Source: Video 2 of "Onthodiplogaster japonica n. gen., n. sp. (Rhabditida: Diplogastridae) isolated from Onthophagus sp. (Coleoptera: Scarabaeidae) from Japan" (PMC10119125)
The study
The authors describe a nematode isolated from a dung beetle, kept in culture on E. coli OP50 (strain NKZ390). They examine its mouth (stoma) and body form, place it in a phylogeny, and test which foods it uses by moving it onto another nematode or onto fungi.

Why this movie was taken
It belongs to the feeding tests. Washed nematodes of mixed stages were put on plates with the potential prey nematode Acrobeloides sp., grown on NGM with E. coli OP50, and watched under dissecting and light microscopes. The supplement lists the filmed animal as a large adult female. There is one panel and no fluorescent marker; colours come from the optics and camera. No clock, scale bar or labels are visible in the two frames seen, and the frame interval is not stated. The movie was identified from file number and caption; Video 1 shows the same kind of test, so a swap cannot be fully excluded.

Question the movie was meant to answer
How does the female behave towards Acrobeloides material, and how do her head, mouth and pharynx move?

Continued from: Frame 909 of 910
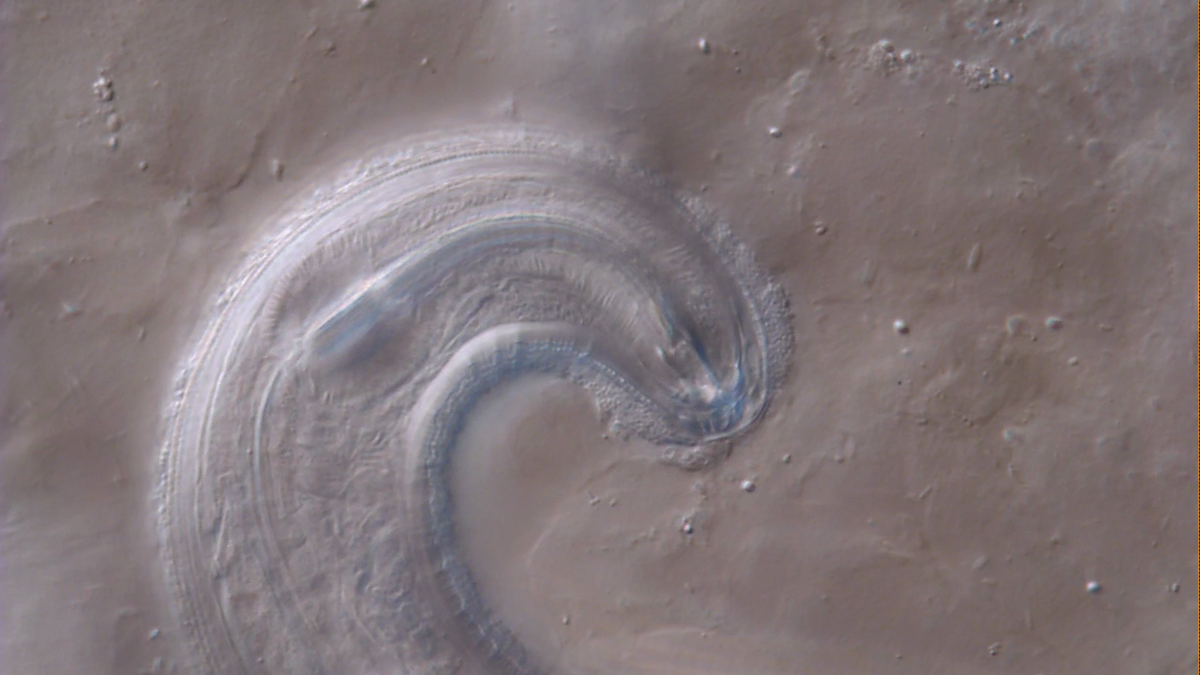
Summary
The female's pharynx works as a muscular suction pump: radial muscle opens the cuticle lining of corpus and median bulb, and elastic recoil probably closes it. Body-wall muscles kept her head curled throughout. About 35 strokes can be counted, from the first near frame 39 to the last near frame 898. With her lips on the prey, strokes were slow, open for about 10 frames and often 35 to 40 frames apart. With her lips turned away (about frames 331 to 423, and again near 645 to 691) they were open for only 5 to 7 frames and came mostly 10 to 18 frames apart. In each stroke followed closely, the stoma base slid toward the lips as the bulb opened. The prey body was tugged from the first stroke on, lost coarse granules and leaked material onto the agar at frames 165 to 173, shrank, and was drawn away at the strokes near frames 717, 739 and 781. A small fringe still hung at her lips at the end. The frame interval is unknown, so no rate in time can be given.

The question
The movie answers most of it. She holds her mouth on the prey material, pulls it with nearly every slow stroke (frames 39, 83, 127, 167), releases it, turns away while pumping quickly (frames 343 to 411, when the prey hardly moves), and returns. Pharyngeal movement is clear: frames 849 and 841 show the open and closed bulb, and the isthmus lumen spreads just as the bulb closes (frames 855 and 869). The prey is large at frame 1, reduced to a thin flap by frame 669 and absent at frame 793, when nearby agar marks are sharp, so focus does not explain the loss. Ingestion plus some leakage explains it best and agrees with the authors' label of feeding on a prey body. No tooth strike or swallowed particle is resolved, the prey's species cannot be read from the film, and its killing is not shown.

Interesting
First, stoma, bulb and isthmus act in sequence: the stoma advances as corpus and bulb open, and the isthmus opens as they close. *Neodiplogaster* shows the same order (PMC4873264), whereas predatory *Pristionchus* shows no obvious stoma protraction. Confidence is high for the coupling of stoma and bulb and moderate for the isthmus. High-speed imaging at fixed focus would test it.

Second, the rhythm changes with contact: slow strokes on prey, quick strokes when turned away. Touch or taste at the lips may switch the mode; *Pristionchus* also pumps more slowly during predation (PMC5677172). Confidence is high for the two rhythms and low for the cause. Comparing pumping on bacteria, on prey and without food, with and without serotonin, would separate the explanations.

Third, prey contents escaped onto the agar during one pull, so not all of the shrinkage was swallowed. Fine grains coating the head, probably *E. coli*, form a separate layer throughout. Confidence is moderate. Differently dyed prey and fluorescent bacteria would show what reaches her intestine.

